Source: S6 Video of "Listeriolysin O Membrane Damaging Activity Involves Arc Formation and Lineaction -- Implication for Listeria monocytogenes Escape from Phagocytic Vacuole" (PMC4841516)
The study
The authors use high-speed atomic force microscopy (HS-AFM) to film listeriolysin O (LLO), a pore-forming toxin of Listeria monocytogenes, acting on artificial lipid membranes, and test how membrane cholesterol and pH affect it.

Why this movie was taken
It is the 0 mol% cholesterol condition of a series (0, 10, 20, 40 mol%). No cells are present: a DOPC lipid bilayer patch lies on a flat mica support, in buffer at pH 5.6 (20 mM MES, 100 mM NaCl, 1 mM EDTA) at room temperature. LLO is added to 500 nM after a patch is located; the frame of addition is not marked. There is no fluorescent label: colour shows surface height, brighter being higher (full colour scale 7 nm). In the first frame the raised area at left is presumably bilayer and the dark area at right mica (inferred from height). Single panel, 600 nm wide, 3 s per image; no printed clock or scale bar.

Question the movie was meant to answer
What, if anything, happens to the bilayer, its border and the neighbouring mica over time with LLO when the membrane contains no cholesterol?

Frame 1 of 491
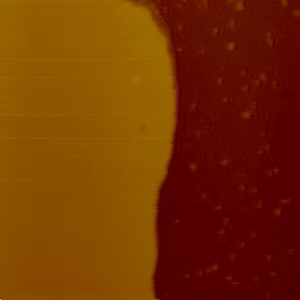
The membrane here is a fluid sheet of DOPC, two leaflets resting on mica over a thin water film, with lipids probably curling around its rim to hide their tails from water. In the wider literature, LLO helps *Listeria* escape the acidic phagosome: its domain 4 recognises cholesterol, monomers diffuse and assemble side by side into arcs and rings, and these drop toward the membrane as they insert β-hairpins to form a pore. The pH of 5.6 suits the toxin, so this experiment removes only its usual receptor, cholesterol, and asks whether LLO can still bind, assemble or damage the bilayer, including at its exposed edge.

At this moment the bilayer is intact. Its surface is nearly featureless, with no arcs or rings and only one faint bump and one shallow dimple, too isolated to call toxin or pore. Its border is smooth and gently curved, as expected when line tension acts on fluid lipid. The mica already carries scattered small particles standing slightly above it. These could be early-adsorbed LLO, lipid remnants or contaminants; because the moment of addition is unmarked, this frame cannot decide. It is best treated as the reference state, not proven to be toxin-free.

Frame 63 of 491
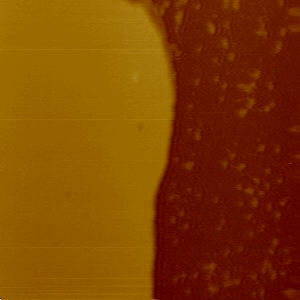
Material keeps settling on the bare mica while the bilayer takes up none that can be seen. Over these three minutes or so, particles gradually become more numerous and some groups fill in, roughly doubling the share of mica they cover to about a tenth, most clearly in the cluster beside the patch's bulge, while several earlier particles stay put. New arrivals sticking next to anchored ones fits this better than free diffusion. The simplest reading is LLO adsorbing nonspecifically to charged mica, which would mean the toxin is present and the quiet bilayer is not just unexposed. Lipid debris or another contaminant remains possible, since these irregular clumps lack any arc or ring shape.

The bilayer shows no arcs, rings or growing holes. The original bump and dimple persist, and a few fainter dimples become resolvable early but do not enlarge, so they are probably small static defects. The dimples and the mica particles drift together, as expected if the defects are fixed to the support. Measured from the main dimple, the border keeps its shape and position within about 4 nm, so lipid is neither spreading nor being lost. The general brightening affects mica and membrane together, so it does not indicate a toxin layer.

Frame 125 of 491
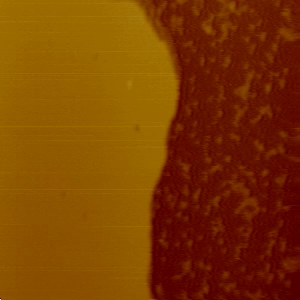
Adsorbate keeps accumulating on the mica, covering about a fifth of it by now, and it grows mainly where it already sits. Beside the patch's bulge, neighbouring particles join into a strip that thickens and branches while staying within a few nanometres of its place, so most deposits are anchored and later arrivals add to them. Farther along, material gathers into one irregular loop late in the interval. It is too ragged and solitary to call an LLO ring, and a chance cluster outline is as likely. LLO sticking to mica remains the probable source.

The bilayer stays sealed: it gains no arcs or expanding holes, only a few faint, shallow dimples. The dimples keep their spacing to one another and so appear pinned, whereas the bump shifts against them by more than 10 nm, perhaps loosely attached material.

The border now changes locally: within about a minute midway through the interval, the bulge and its flank advance roughly 15 nm, while the edge farther along barely moves. Line tension alone would smooth it. Mica particles in the same part of the scan hold still, which argues against distortion of the whole image there. Fluid lipid may be creeping over mica and catching on adsorbate, although the way the tip meets this steep edge could also displace its outline.

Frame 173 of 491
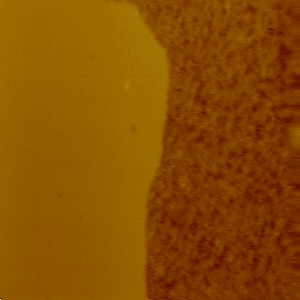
The mica is now being coated quickly, while the bilayer beside it still takes up nothing visible. Deposits stay patchy for about the first minute, then appear to jump in coverage within one 3 s image. From there they join into a network whose gaps narrow until little bare mica remains, and the layer's mean height climbs from about a tenth to nearly half of the bilayer's. This granular layer is unlike the smooth sheet spreading DOPC should form, so it is probably LLO adsorbing nonspecifically. The faster growth could mean that toxin was added or reached the field then, or that adsorption became cooperative. If it was addition, the earlier particles need not be LLO.

The single-image jump coincides with the end of the scan streaks and with the bulge's crest falling back 10–18 nm. These together suggest that tip contact or feedback changed, so part of the jump and of the earlier advance is probably imaging; the filling that follows continues for more than a minute and is real growth. One flank of the bulge keeps most of its roughly 15 nm advance, so some lipid creep remains plausible.

Despite this likely exposure, the bilayer gains no arcs, rings or growing holes, and its bump and main dimples persist. That fits a lack of stable binding without cholesterol, though very brief binding could escape detection. The edge shows no progressive erosion afterward.

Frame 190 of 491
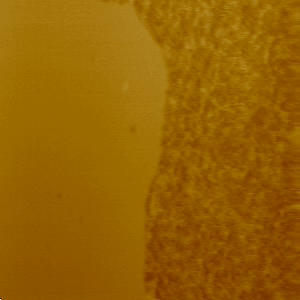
The layer on the mica is now thickening as well as filling its gaps, while the bilayer still holds no visible toxin. Over about 50 s the last low pits close and the layer rises from about half to about three quarters of the membrane's height, most clearly in the final 10–20 s. Overall brightness drifts, so this comparison is the safer measure. Its grain pattern is almost wholly replaced within a minute, so new material is overlaying or displacing the old. Crowding of LLO lying low on the mica could explain this thickness; upright toxin is not required, since in related cytolysins upright oligomers rise about 8–11 nm above a membrane [PMC5437283]. Lipid debris could contribute.

Coarser strands and a few curved outlines appear late. One runs beside the concave part of the border, separated from it by a narrow groove, suggesting material collecting on mica next to the rim rather than inserting into it. None persists clearly enough to be called an LLO arc or ring.

The bilayer's bump and main dimples persist without growing, and its border stays within a few nanometres. Without cholesterol, even dense neighbouring adsorbate has not visibly eroded this edge.

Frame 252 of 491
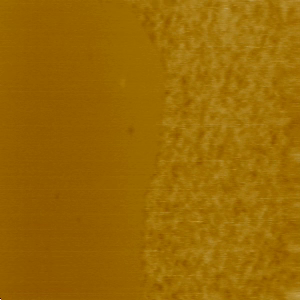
The protein layer on the mica keeps building until it stands slightly above the bilayer, while the membrane itself still stays bare. The layer draws level within about the first 30 s, clearly overtops the membrane by roughly a minute and a half, then rises more slowly. The bilayer's apparent sinking is probably a shift in the height baseline, since it stays smooth and keeps its main dimples. The excess is only about a seventh of the bilayer's own height, probably less than 1 nm. That fits a densely packed, low-lying layer of LLO better than upright molecules, which would stand far taller, although soft protein compressed under the tip cannot be excluded. Brief streaks suggest some of the top material is loosely held.

Once the layer is level with the membrane, its grain pattern begins to settle: many grains now stay recognisable for a minute or more, unlike during the rapid filling. The layer is therefore becoming packed rather than continually replaced.

The groove along the concave border closes and the rim looks more ragged, yet the edge holds within a few nanometres relative to the dimples. Adsorbate abutting or slightly overhanging the lipid explains this better than insertion or erosion. LLO apparently accumulates readily on mica but not, visibly, on cholesterol-free DOPC.

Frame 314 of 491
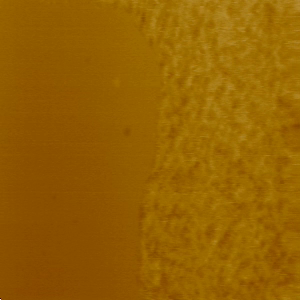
The layer on the mica has stopped thickening and is settling into a largely fixed pattern, while the bilayer still carries no visible toxin. After a slight further rise in the first minute, its height above the membrane stays level, as expected if mica sites are nearly saturated. Many grains and gaps remain recognisable across the whole three minutes, drifting with the support, so the layer is mostly anchored and only slowly rearranging. Beside the bulge some grains line up as slanted strands. Crowded LLO may be associating side by side there, but tip dragging could also align loose protein, and none closes into a lasting ring.

A narrow groove partly reopens along the concave border, which suggests adsorbate lining the rim, with the lipid edge acting as a passive boundary. Near the end, drift brings a small, smooth spot into view at the far edge of the imaged area, within the granular layer. It lies level with the bilayer, so it may be a separate DOPC island that the adsorbate also leaves bare.

The main bilayer keeps its dimple, which neither widens into a pore nor multiplies, and the fainter ones barely show. Measured from that dimple, the border moves only a few nanometres. Continued proximity to probable LLO has therefore not produced visible insertion or erosion without cholesterol.

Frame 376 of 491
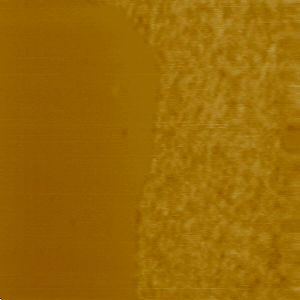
The system is close to a steady state: the layer on the mica, probably LLO, neither thickens by more than a few percent nor loses its pattern, and the bilayer remains free of visible toxin. Most grains and gaps present three minutes ago can still be recognised, so adsorption is nearly saturated and exchange is slow. The slanted strands beside the bulge become less distinct without forming arcs or rings, which gives no support to lateral association building longer oligomers here.

At the far edge of the imaged area, the smooth spot stays in place within the granular layer. It remains level with the main bilayer, as a small DOPC island free of adsorbate would.

The bilayer gains no arcs or growing holes, and its main dimple stays small. The bump ends about 13 nm closer to that dimple, although the dimples keep their spacing from one another. The bump is therefore probably material loosely held on or under the fluid membrane, moving relative to defects pinned on the support. Without cholesterol, the border still shows no progressive loss.

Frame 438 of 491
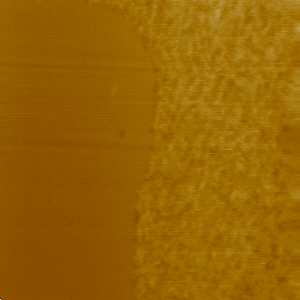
The system stays near steady state: the layer on the mica, probably LLO, keeps most of its grain pattern with only slow local changes and no sustained thickening. Its brightness rises and falls along with the neighbouring bilayer's, so these fluctuations are a drifting baseline rather than adsorption.

Far from the main border, at the edge of the imaged area, the rounded, smooth spot persists within the granular layer. It lies at the bilayer's height and is about as flat as the bilayer, whereas a bare gap in the layer would drop by roughly a whole bilayer thickness. It is therefore probably a small DOPC island that also stays free of adsorbate, which would repeat the main patch's behaviour in the same field.

The main bilayer gains no arcs, rings or growing holes. Its dimple and faint bump persist, and its border stays within about 5 nm of its earlier distance from the dimple. The late dark bands across the membrane follow scan lines, so they are not cracks. Prolonged contact with dense adsorbate still produces no visible damage without cholesterol.

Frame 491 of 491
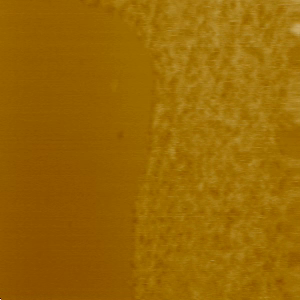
The system ends in the same near-steady state: the layer on the mica, probably LLO, still shows most of the grain pattern it had minutes earlier and does not clearly thicken, since its height rises and falls together with the bilayer's. A taller lump at the edge of the imaged area becomes more distinct, probably an aggregate that drift partly brings into view. The smooth, rounded spot nearby keeps its outline and stays level with the bilayer, so a small DOPC island remains the likeliest reading.

The bilayer gains no arcs, rings or growing holes. Its dimple persists at the same width, and the faint bump shifts about 10 nm away from it while the dimples stay fixed. The dark bands disappear as expected of scan artefacts, and the border stays within about 5 nm of its earlier distance from the dimple.

Over roughly 25 minutes, then, the mica filled with adsorbate while cholesterol-free DOPC showed no stable binding, insertion or edge erosion. This fits LLO needing cholesterol as its receptor, but the movie alone cannot prove that this toxin was active or exclude very brief, transient binding; the cholesterol-containing membranes supply that comparison.

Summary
In the wider literature, LLO's domain 4 recognises cholesterol, then monomers assemble into arcs or rings and insert to form pores. This bilayer offers the toxin lipid and a free edge, but no cholesterol.

At the start, the DOPC patch is smooth and only sparse particles lie on the mica. For about 7 minutes, adsorbate grows slowly, mostly in place, to cover a quarter to a third of the mica. At about 7.3 minutes coverage jumps within one image, partly an imaging change, and then fills in quickly until little bare mica remains by about 8.5 minutes. The layer thickens, draws level with the bilayer at about 10 minutes and overtops it slightly by about 11. From roughly 13 minutes it barely thickens, and most of its grain pattern stays fixed for minutes at a time until 24.5 minutes.

The layer is probably LLO held nonspecifically by mica. Throughout, the bilayer stays smooth and gains no arcs, rings or growing holes. Most of its border stays within several nanometres of its starting position. The bulge is the exception: near 5 minutes it advances about 15 nm; its crest falls back in a single image at 7.3 minutes, while one flank keeps most of the advance for at least the next two minutes. Lipid creep and tip effects may both contribute, but neither is erosion.

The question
With no cholesterol, the bilayer shows no visible binding, assembly or pore formation, and its border is not progressively eroded, while the mica becomes densely coated. Frames 1 and 491 show this most directly: the same dimple persists, with the border beside it about 65 nm away at first and about 60 nm at the end. Frames 125, 173 and 252 show the mica filling and the layer rising past the membrane. A smooth spot level with the bilayer, visible from about 15 minutes, is probably a second DOPC island that also stays bare.

The companion movies show what activity looks like at the same field size and frame interval. At 10 mol% cholesterol a granular front takes over most of the smooth area; at 20 mol% the smooth membrane first becomes crossed by scan streaks, probably mobile toxin, then arcs appear at its edges and it breaks up; at 40 mol% arcs and rings cover much of the field. Here the bilayer stays free of such streaks once the mica is fully coated. This comparison supports missing cholesterol as the reason for the inactivity. The movie cannot by itself identify the adsorbate as active LLO, mark when toxin arrived, or exclude very brief binding.

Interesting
1. After about 7.3 minutes the mica layer grows more than ten times faster than before. This could mark toxin arrival, or cooperative adsorption in which bound molecules help others stick. The sustained acceleration is clear; the initial one-image jump coincides with the end of scan streaks and is partly imaging. Test: timestamp the injection and any change of scan settings, vary the dose, and include a buffer-only control.

2. The layer ends only about a fifth of a bilayer height above the membrane, probably less than 1 nm, and then nearly freezes. Upright oligomers of a related cytolysin rise about 8–11 nm above a membrane [PMC5437283], so low-lying, tightly packed LLO is likelier than upright toxin, unless the tip compresses it. I am confident of the relative height and of the pattern's persistence, less so of the molecules' orientation. Test: scratch the layer to measure its thickness and image at lower tip force.

3. Small dimples in the fluid bilayer keep almost the same spacing throughout and drift with the mica, while a bump among them shifts by 10 nm or more. The dimples are probably pinned by the support, and the main one never widens, which suggests that packing defects alone do not admit the toxin. I am confident they are stable, less so that they expose lipid tails. Test: image before toxin at higher resolution, then compare edges and deliberately made defects with and without cholesterol.

